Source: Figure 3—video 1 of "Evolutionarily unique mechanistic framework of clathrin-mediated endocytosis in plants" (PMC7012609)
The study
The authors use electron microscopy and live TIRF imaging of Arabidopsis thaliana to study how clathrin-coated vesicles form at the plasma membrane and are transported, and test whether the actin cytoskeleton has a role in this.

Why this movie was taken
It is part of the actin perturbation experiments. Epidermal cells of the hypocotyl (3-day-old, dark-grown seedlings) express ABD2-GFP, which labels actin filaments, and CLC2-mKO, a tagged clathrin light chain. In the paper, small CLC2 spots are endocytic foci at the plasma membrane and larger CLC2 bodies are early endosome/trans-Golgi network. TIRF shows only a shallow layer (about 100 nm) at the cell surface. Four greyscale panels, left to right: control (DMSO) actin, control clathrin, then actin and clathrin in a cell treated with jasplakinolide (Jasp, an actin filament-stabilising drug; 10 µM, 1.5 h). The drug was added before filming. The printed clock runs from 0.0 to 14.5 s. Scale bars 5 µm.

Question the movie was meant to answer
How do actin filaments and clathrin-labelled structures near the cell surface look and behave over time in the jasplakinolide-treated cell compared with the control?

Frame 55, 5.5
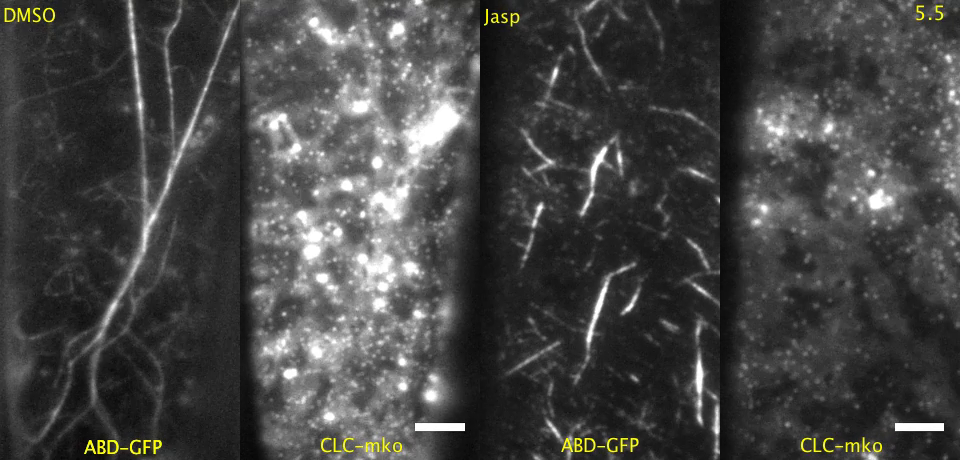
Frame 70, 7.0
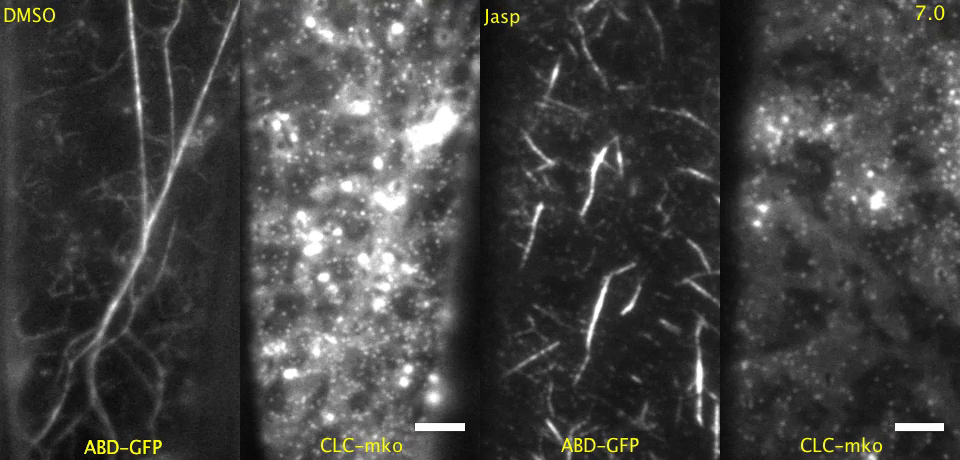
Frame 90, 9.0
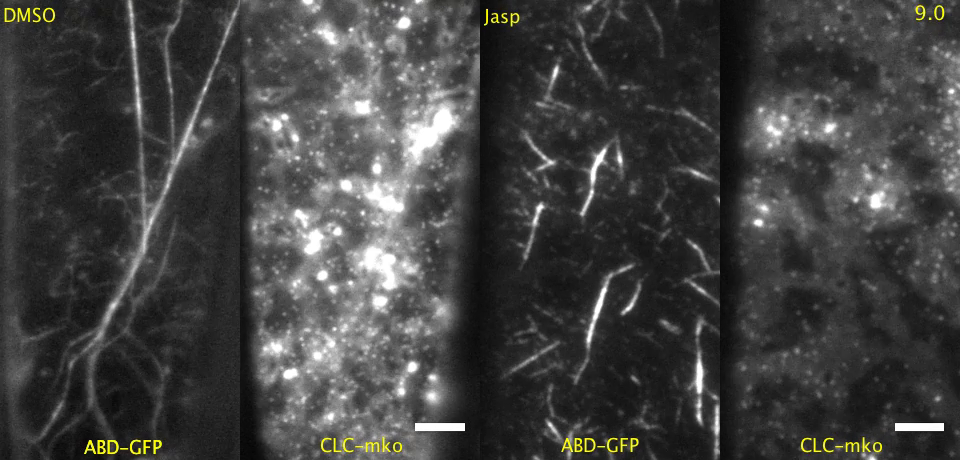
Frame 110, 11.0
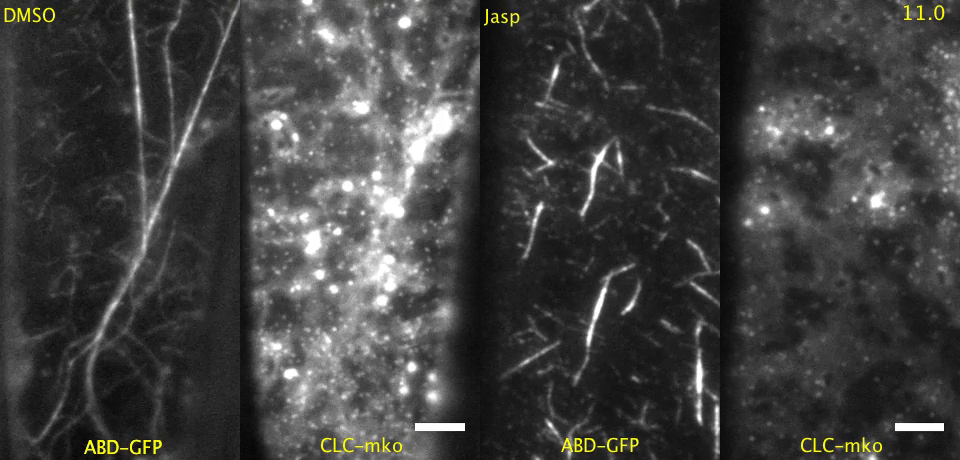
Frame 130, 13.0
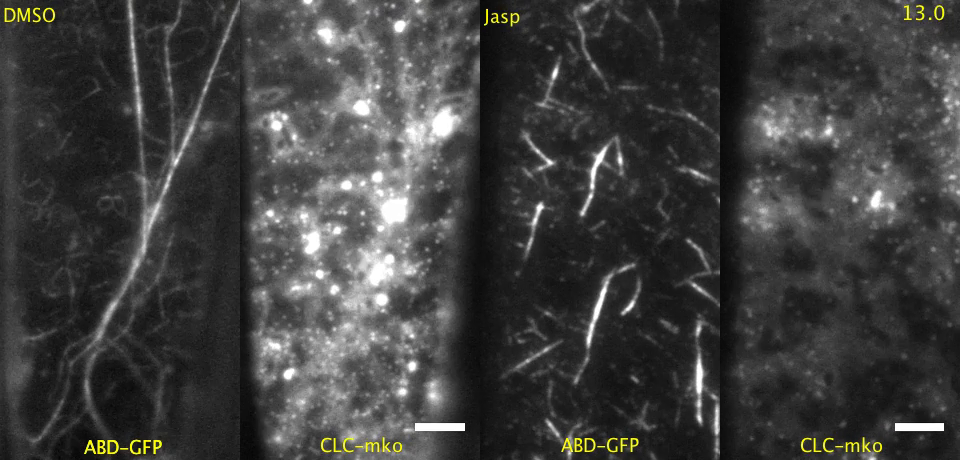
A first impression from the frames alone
A clustered TGN population is relocated piecemeal to the cable junction, as a small body and later a large lobe. The frames show a small body advancing from the side cluster in frames 42-50, then a much larger lobe pinching off, running along the diagonal cable line and packing into the junction mass in frames 110-130. By frame 146 the source is a small round remnant and the junction mass is the larger of the two. Early endosome/TGN bodies are known to be mobile singly. Here a multi-body aggregate seems to be divided and handed over as cargo between two gathering sites. Cohesion of the aggregate, followed by fusion or tight packing at the destination, is inference. The largest masses are saturated, so conservation of material cannot be judged by eye.

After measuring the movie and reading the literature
Clathrin-marked bodies shift between clusters along actin cable
In one untreated plant cell, three clathrin-marked bodies moved a few micrometres along a thick actin cable from a crowded side cluster to another cluster where cables meet, which looks like ordinary regrouping of mobile endosome/Golgi bodies.

What cannot be tested comes first. This film cannot say which motor acts, whether membranes fuse, or whether cable junctions are favoured. It shows one cell and one passage, without a Golgi or second TGN marker.

What is seen is solid but small. The 149 frames hold 30 images at 0.5 s and do not drift. A small body crosses from the side cluster towards the junction at 3.5-5 s. From 10.5 s a leading body and then a larger lobe follow. All nine of their measured positions lie within 3 px of the diagonal cable, where 5.7% of random points lie within 6 px. Three bodies arrive. A fourth separates but stops beside the source.

The obvious rival is that the source sinks out of the TIRF layer. With the threshold corrected for bleaching, the source stays near 1,100-1,200 px until the lobe leaves, and then remnant, trailing body and lobe together make 98% of the earlier area. For the lobe, sinking is unlikely. For the small body I can say less: the source did not shrink when it left, so its origin rests on the kymograph.

The reading of a divided aggregate is weaker. The mass looks single because it is saturated. The unsaturated actin panel, which carries signal at clathrin bodies, shows at least two separate spots in it from the start. The lower one fades before the lobe leaves, so I match them by position only. I infer that neighbours left in turn. At the junction the joined outline ends 14-19% smaller than the sum. Packing, overlap in depth or partial fusion would all give that.

Does it recur? In the mock half of Figure 4-video 2 a multi-body group regroups within seconds, and 37 of 118 tracks moved at least 2 µm against 0 of 91 in LatB. The DMSO cell of Figure 3-video 2 gave only 1 of 113, and the jasplakinolide cell here is not clearly stiller than its control. My tracker also missed the lobe itself, so its rates in this film are not used.

The source paper prints this cell in Figure 3B and states that EE/TGN move along actin and aggregate when it is perturbed. It does not describe transfer between clusters in what I read. Detachment of clathrin-positive TGN pieces (PMC7997971) and comparable speeds on plant actin (PMC8514473) are known. What is left is one example of known mobility. Counting arrivals at junctions and elsewhere on cables, in many cells and below saturation, would decide whether it is more.

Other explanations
1. The source sinks and an unrelated body rises at the junction. For: shallow TIRF, saturation. Against: intermediate positions on the cable for all three bodies and a 98% area account for the source when the lobe leaves. Probability 0.03 for the lobe; about 0.1 that the small body came from outside the mass, since the source did not shrink.
2. A coherent aggregate is torn and the pieces fuse on arrival. For: narrow neck at 10-11 s, one outline after 12.5 s, joined area 14-19% below the sum. Against: separate spots in the source from the start, neck occupied by a separate leading body. Overlap in depth, packing or saturation would give the same shrinkage. Probability 0.1.
3. Bulk cytoplasmic flow carries the bodies. For: moving haze. Against: the trailing body stops and the body near (387,260) stays. Flow confined to the cable is not excluded; 0.2 as a contribution, overlapping with the main explanation.
4. Drift, bleaching, display or splicing: under 0.02. Bleaching does explain the apparent slow shrinkage of the source before 10 s at fixed threshold (1195 to 766 px; nearly flat when corrected).

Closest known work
Nearest: PMC7012609, the source (opened by keyword): same cell, EE/TGN moving on actin, aggregation when actin dynamics stop. Left as new: only that three bodies passed from one cluster to another at a cable junction in this cell.
PMC7997971 (opened by keyword): a CLC2-mKO-positive part of the TGN detaches as a Golgi-independent TGN and fragments. Same: clathrin-positive TGN piece separates. Differs: a single TGN over tens of seconds, no delivery to another cluster.
PMC6294250 (opened by keyword): GI-TGN detach from GA-TGN; TGN clusters after loss of TGNap1 or microtubules. Differs: mutant or drug, microtubules.
PMC8514473 (opened by keyword): Golgi average 0.72 µm/s, MyoB-type puncta 1-9 µm/s on actin. Same: speed range. No cluster transfer in passages read.
PMC10656550 (opened by keyword): myosin XI drives Golgi movement; actin disruption aggregates Golgi. No cluster transfer in passages read.
PMC13680970 (abstract opening only): indirect effects on organelle movement.

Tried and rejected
Blind tracking in this movie: DMSO 3 of 51 (or 5 of 38 at a stricter threshold) tracks moved at least 2 µm, Jasp 1 of 37 (1 of 32). It found the small body but not the lobe as a track, so it fails half its positive control and undercounts here; no claim rests on these rates. 
Merge/split counts in Fig. 4-video 2: LatB gave more (40/30) than DMSO (25/25) through flicker at the threshold; dropped. 
Overlap of bright pixels at 5 s: Fig. 4-video 2 DMSO 0.275, LatB 0.697; this movie DMSO 0.412, Jasp 0.502, and at 0.5 s DMSO 0.683, Jasp 0.652, so Jasp is not a clear negative control. 
Fixed-threshold areas (joined mass 88-95% of sum) flatter the additivity; the corrected value is 81-86% by 13-14.5 s. 
ROI means as a conservation test: dropped for saturation.

